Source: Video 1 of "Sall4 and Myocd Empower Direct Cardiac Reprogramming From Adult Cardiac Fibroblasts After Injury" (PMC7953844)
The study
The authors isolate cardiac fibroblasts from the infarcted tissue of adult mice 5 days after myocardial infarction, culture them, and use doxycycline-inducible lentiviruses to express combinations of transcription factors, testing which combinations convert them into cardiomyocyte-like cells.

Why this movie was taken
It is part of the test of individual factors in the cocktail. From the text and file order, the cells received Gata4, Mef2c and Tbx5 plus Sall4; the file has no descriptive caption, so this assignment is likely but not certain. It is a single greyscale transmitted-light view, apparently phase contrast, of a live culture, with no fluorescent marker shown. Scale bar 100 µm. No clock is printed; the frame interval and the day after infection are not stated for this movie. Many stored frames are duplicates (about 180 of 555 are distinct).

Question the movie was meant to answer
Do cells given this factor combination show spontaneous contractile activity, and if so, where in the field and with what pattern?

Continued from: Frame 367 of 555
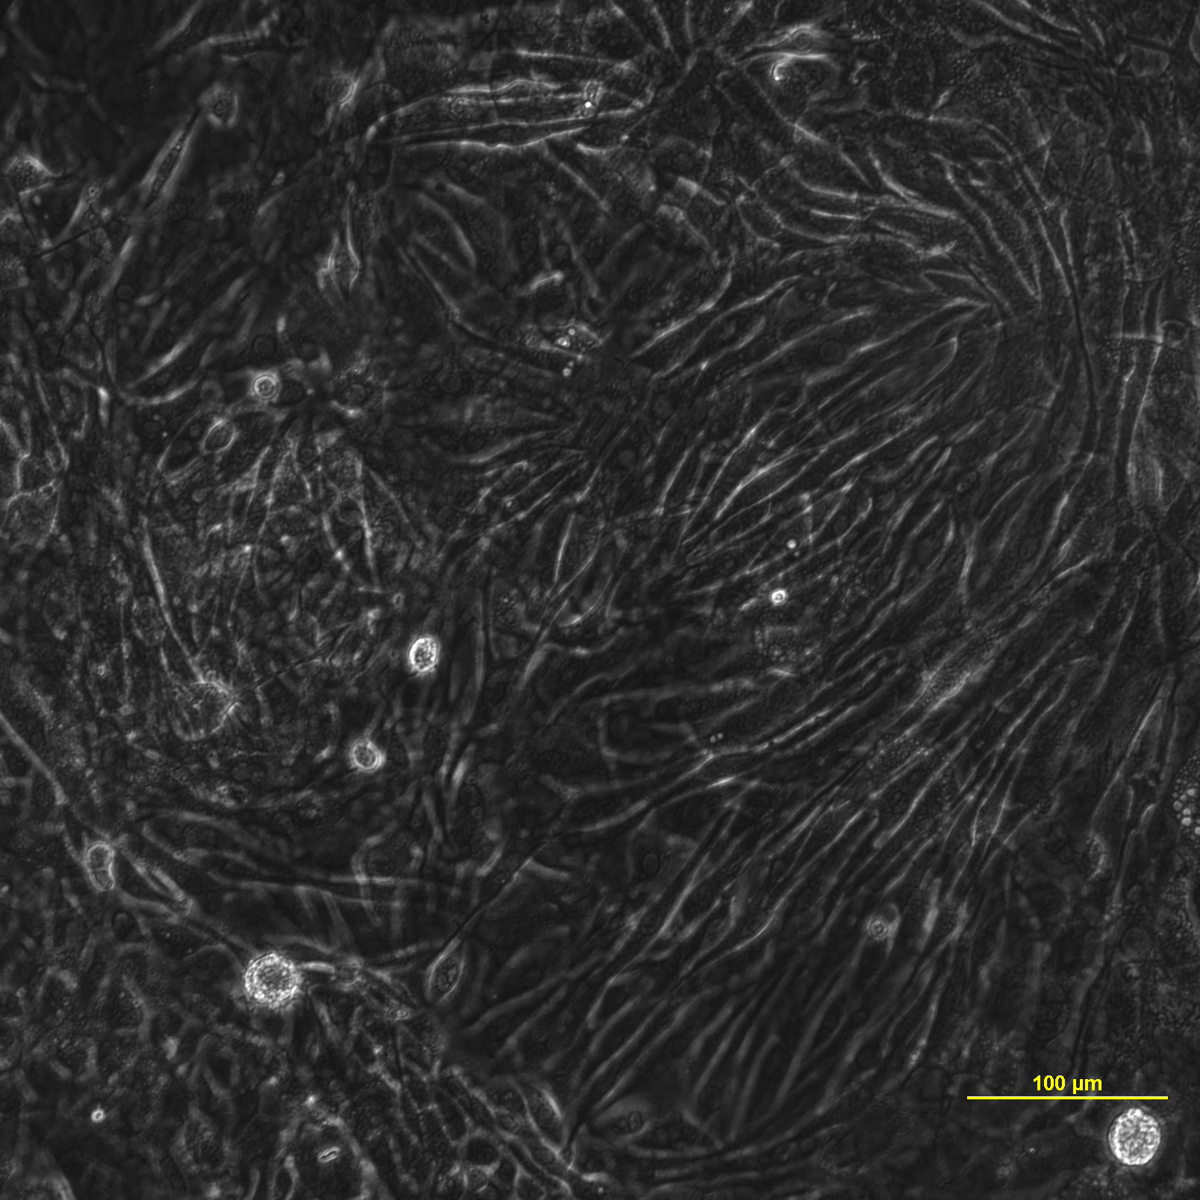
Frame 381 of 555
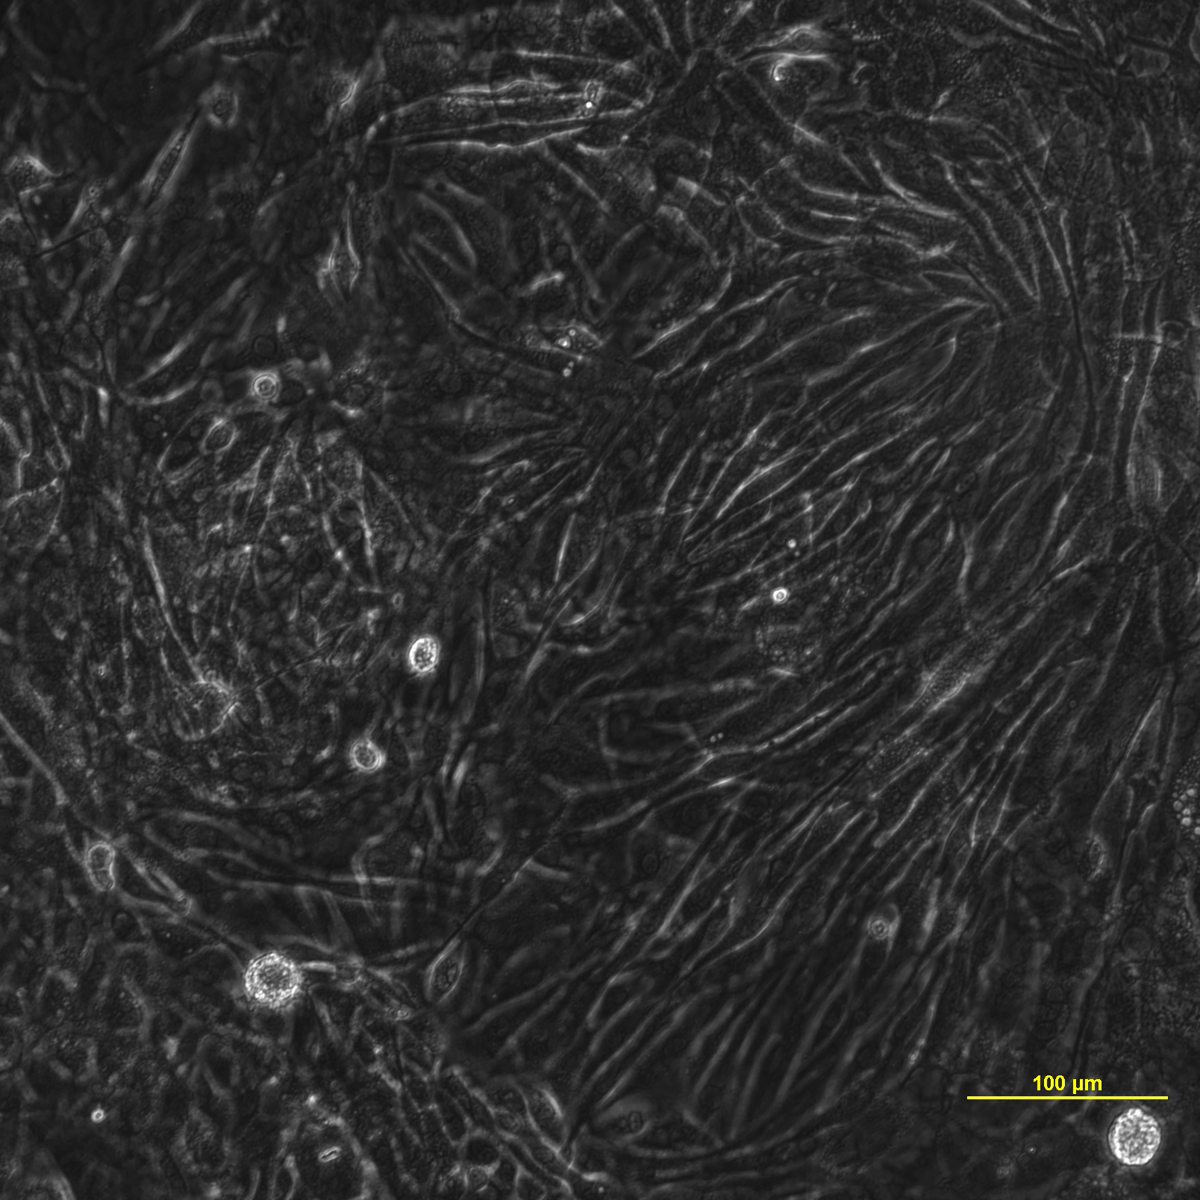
The middle bundle beats for a third time. At frame 371 the looped spindle ends travel about 2.3 µm inward, the far convergence moves about 1.5 µm the opposite way and the refractile body is carried about 1.7 µm, with the same directions and nearly the same sizes as at frame 57. Onset comes 157 frames after the second beat, matching the 157 between the first two, so the middle bundle has a regular rhythm. The small pull around the dark convergence point from frame 362 came just before and was probably its first recruited part.

At frame 381 the middle has relaxed by almost half, and the long outer bundle now reaches its own peak, as it did one renewal of the picture after the first beat. A repeated lag in that bundle fits conduction through poorly coupled cells, though mechanical dragging is possible. The disordered patch does not contract at all; its rounded cells stay within about 0.2 µm of rest. Patch and bundle can therefore beat separately, and their coincidence around frame 214 was not obligatory.

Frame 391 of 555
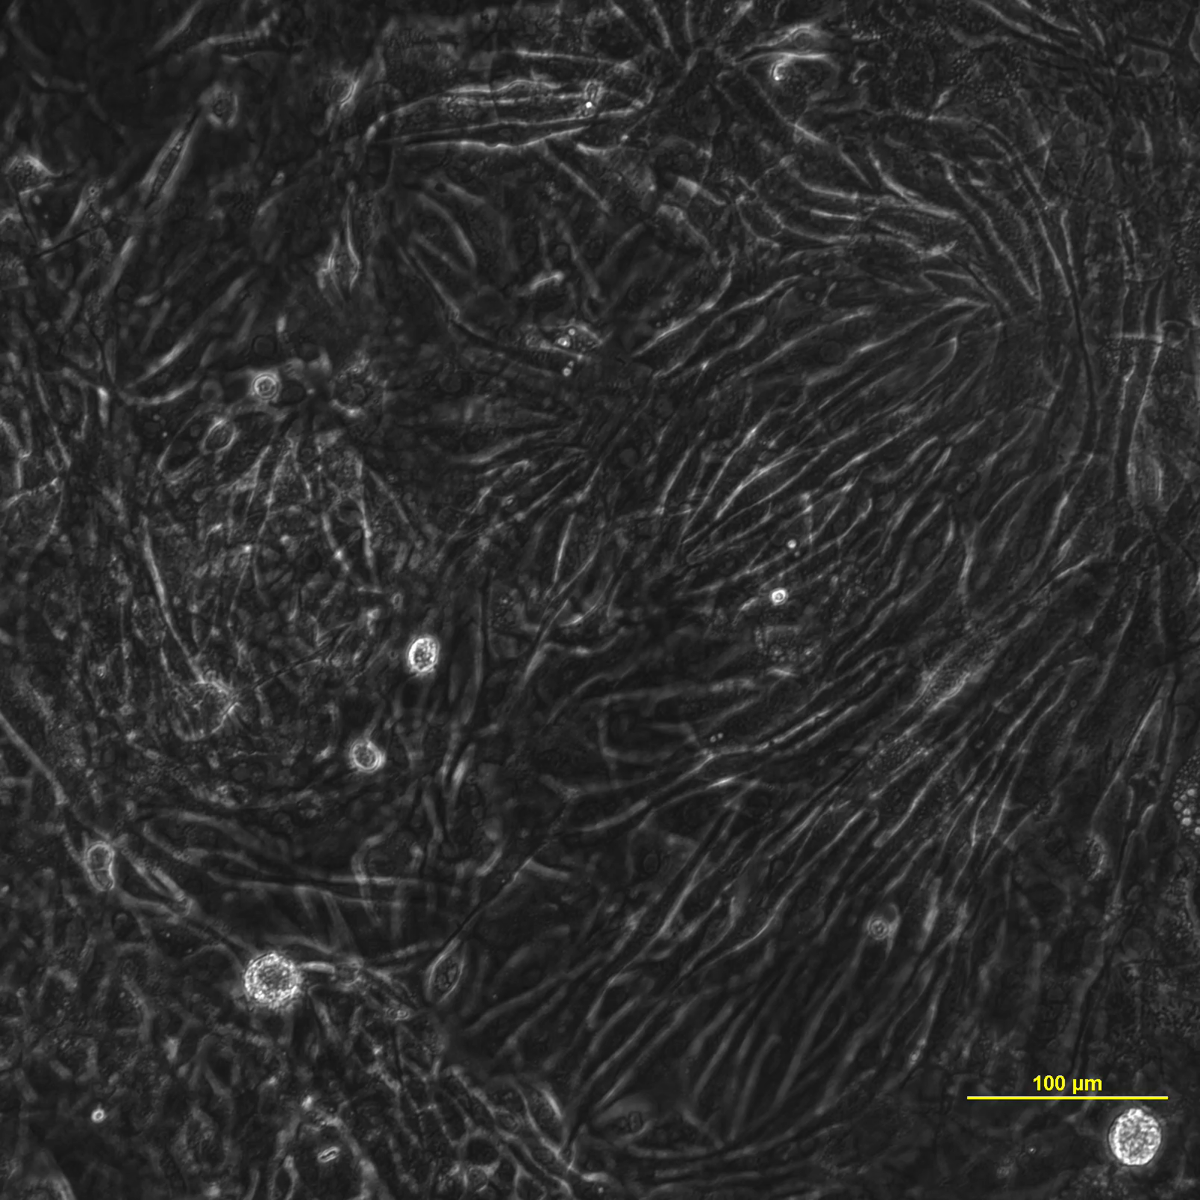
The middle bundle and the long outer bundle relax. The half-released posture lasts through frame 389 because the stored picture is not renewed. At frame 390 the middle and far spindles keep only about 10% of their full displacement, the outer bundle about a quarter, and the refractile body lies within about 0.3 µm of rest. Spindles beside the dark convergence point are a little slower to return, which accounts for the change in its fine strands.

The third beat thus repeats the first: fast pull, release in two or three steps, then rest. Such a reproducible cycle is well explained by a calcium pulse acting on sarcomeres and by its removal, and poorly by fluctuating stress-fibre tension. The granular cell above the dark centre and the neighbouring spindles are probably just carried back by recoil. A separate cluster beyond the large rounded cell below the patch is displaced by about 1 µm at the same moment, so small, local activity continues outside the main beat.

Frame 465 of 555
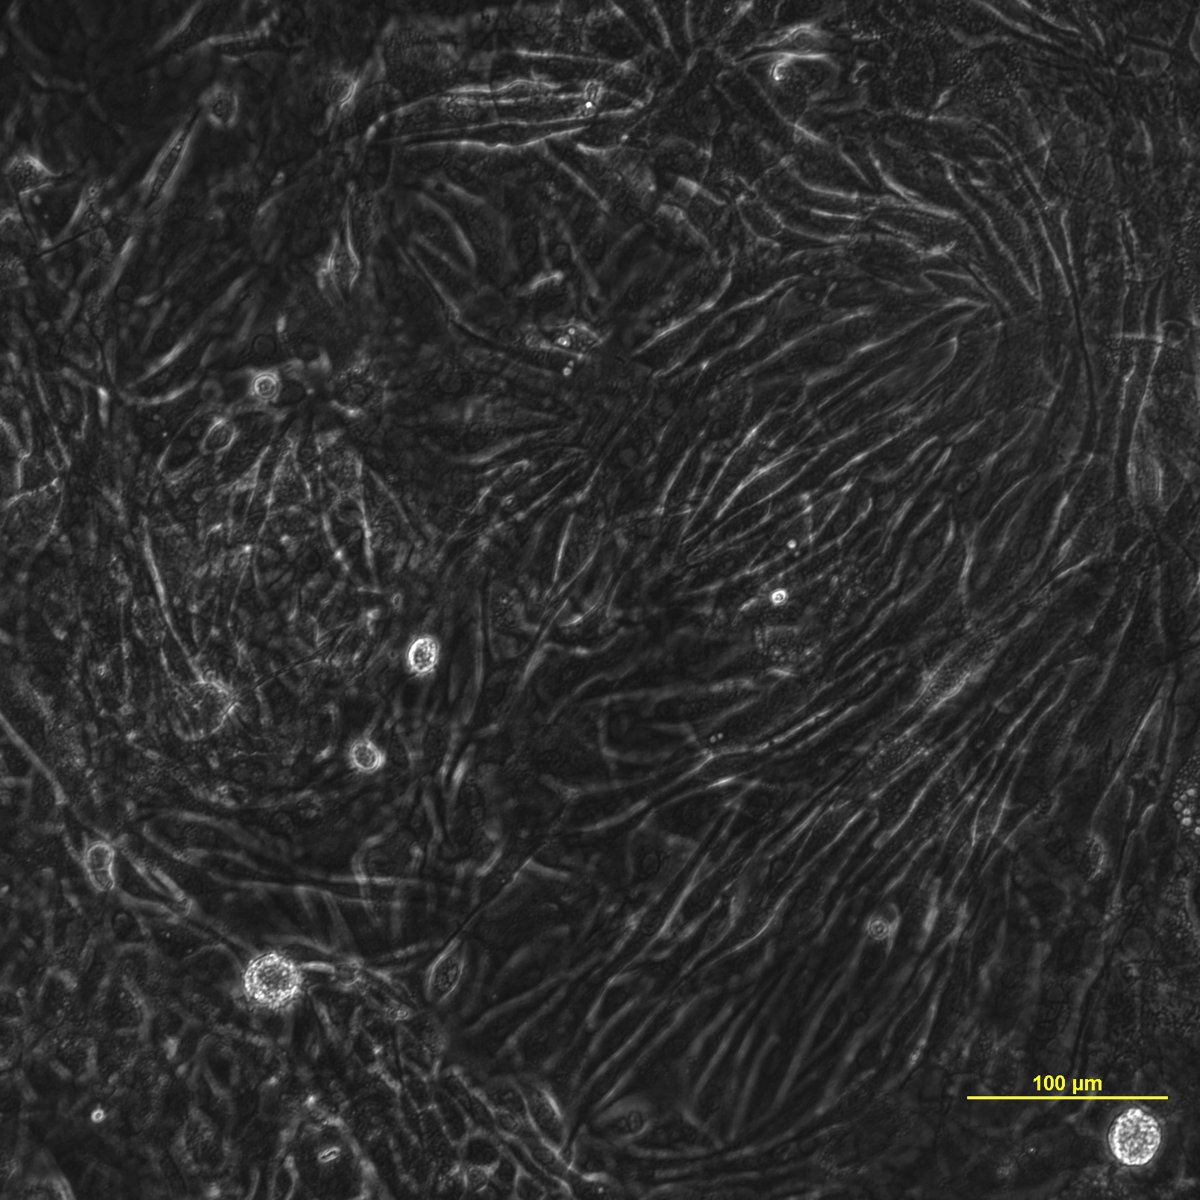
The sheet rests between beats. The last traces of the third beat fade by about frame 408, and the middle bundle, the far convergence and the disordered patch then stay at resting length; the refractile body and the fan's rounded cells return to the same positions they held in earlier pauses. The precise return to one posture is informative: the cells shorten reversibly and do not creep or remodel from beat to beat.

Two small, local twitches occur in the pause. The flat cells outside the patch shift by about 0.6 µm at frames 427 to 435, and the small group of middle spindles moves again, by about 0.5 µm, from frame 455. That group has now moved during the pause before each of the three beats as well. It may be a few cells releasing calcium spontaneously without exciting the bundle; whether they help to trigger the beat or only twitch beside it cannot be told. The patch has now been quiet since its relaxation at frame 233, so its activity is less frequent or less regular than the bundle's.

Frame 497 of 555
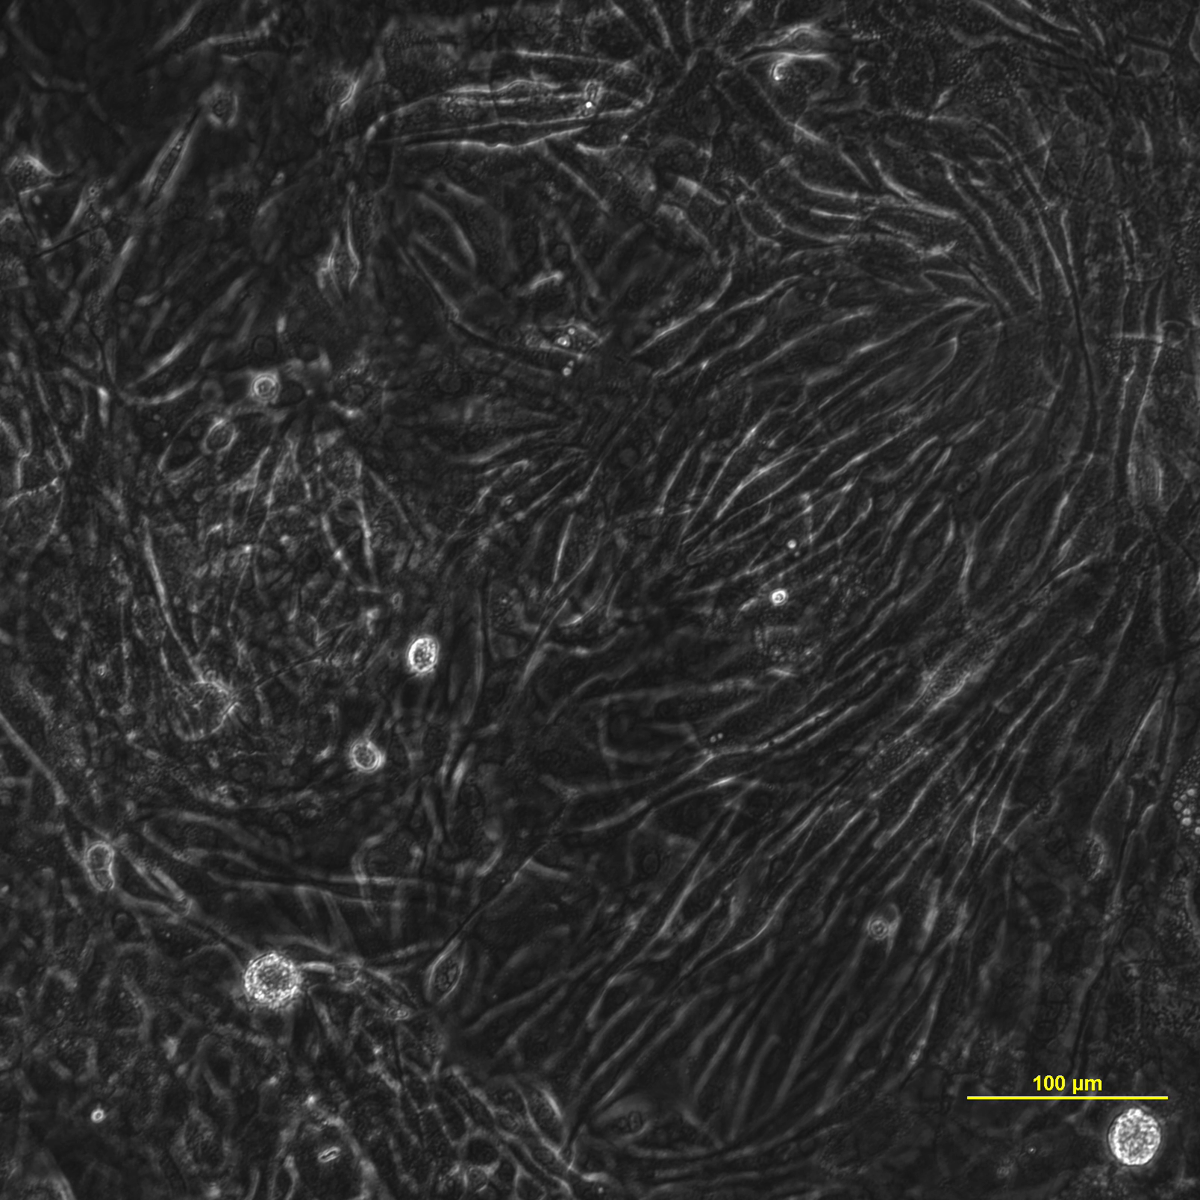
The sheet stays at rest until frame 492, when the disordered patch begins a small pull. The local twitch of the middle spindles ends by about frame 473. The rounded cells of the fan then keep their resting places at frames 476, 481 and 486; there is no back-and-forth cycle before the pull. At frame 492 both rounded cells at the fan's upper end move about 0.5 µm into the patch, and strands near the convergence point shift with them, while the cells on the opposite side, the bright rounded cell and the middle bundle hold still.

The same small inward shift came just before the patch's large contraction at frame 94, so this may be the first part of a beat, as calcium release begins in a few cells beneath the fan. It could also remain a weak local twitch or a small rise in stress-fibre tension; the posture is still held at frame 497. The middle bundle's quiet again shows that the patch can act on its own.

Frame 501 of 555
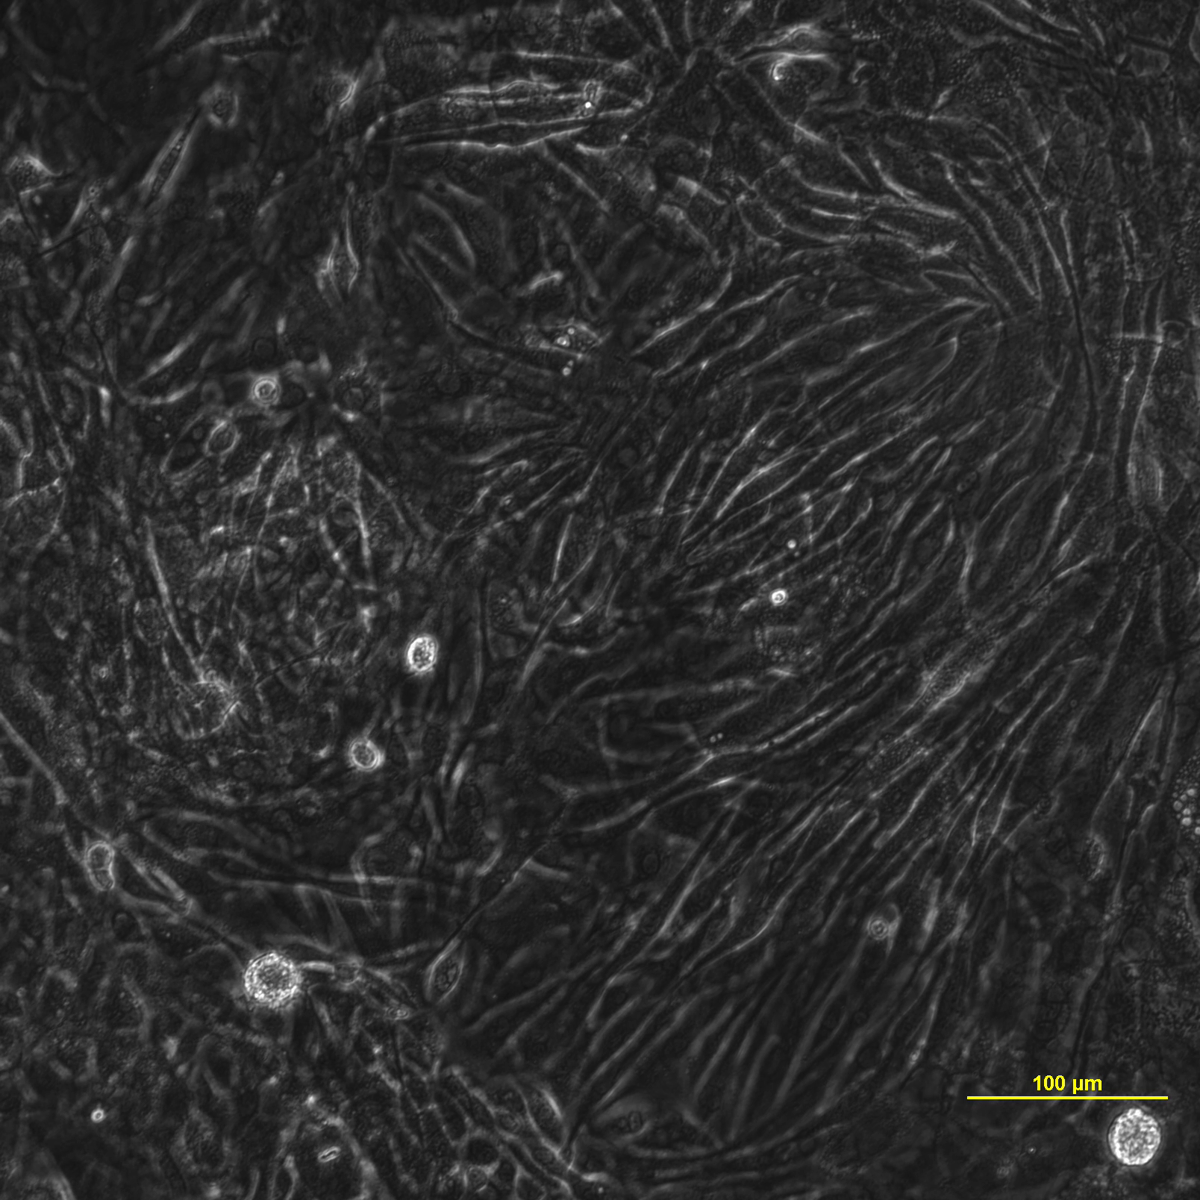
The cells of the disordered patch contract as a unit, completing the pull that began at frame 492. At frame 501 the two rounded cells at the fan's upper end have been carried about 2 µm from rest into the patch, and the two on its opposite side shift by about 0.7 µm toward them. Granules and strands are drawn in from every side, and the centre loses more than 4% of its area. The middle bundle's refractile body and the large rounded cell below the patch stay in place, and stage drift or focus change would not make opposite edges converge.

This repeats the contraction of frame 94 in place, direction and size, so it is a third beat of the patch after those at 94 and 214. Calcium-triggered sarcomere shortening in cells beneath the fan probably drags these rounded passengers through shared adhesions. Gap junctions may synchronise several cells, though one strong puller could do the same. The intervals, about 120 and then 287 frames, are unequal, so the patch is less regular than the middle bundle.

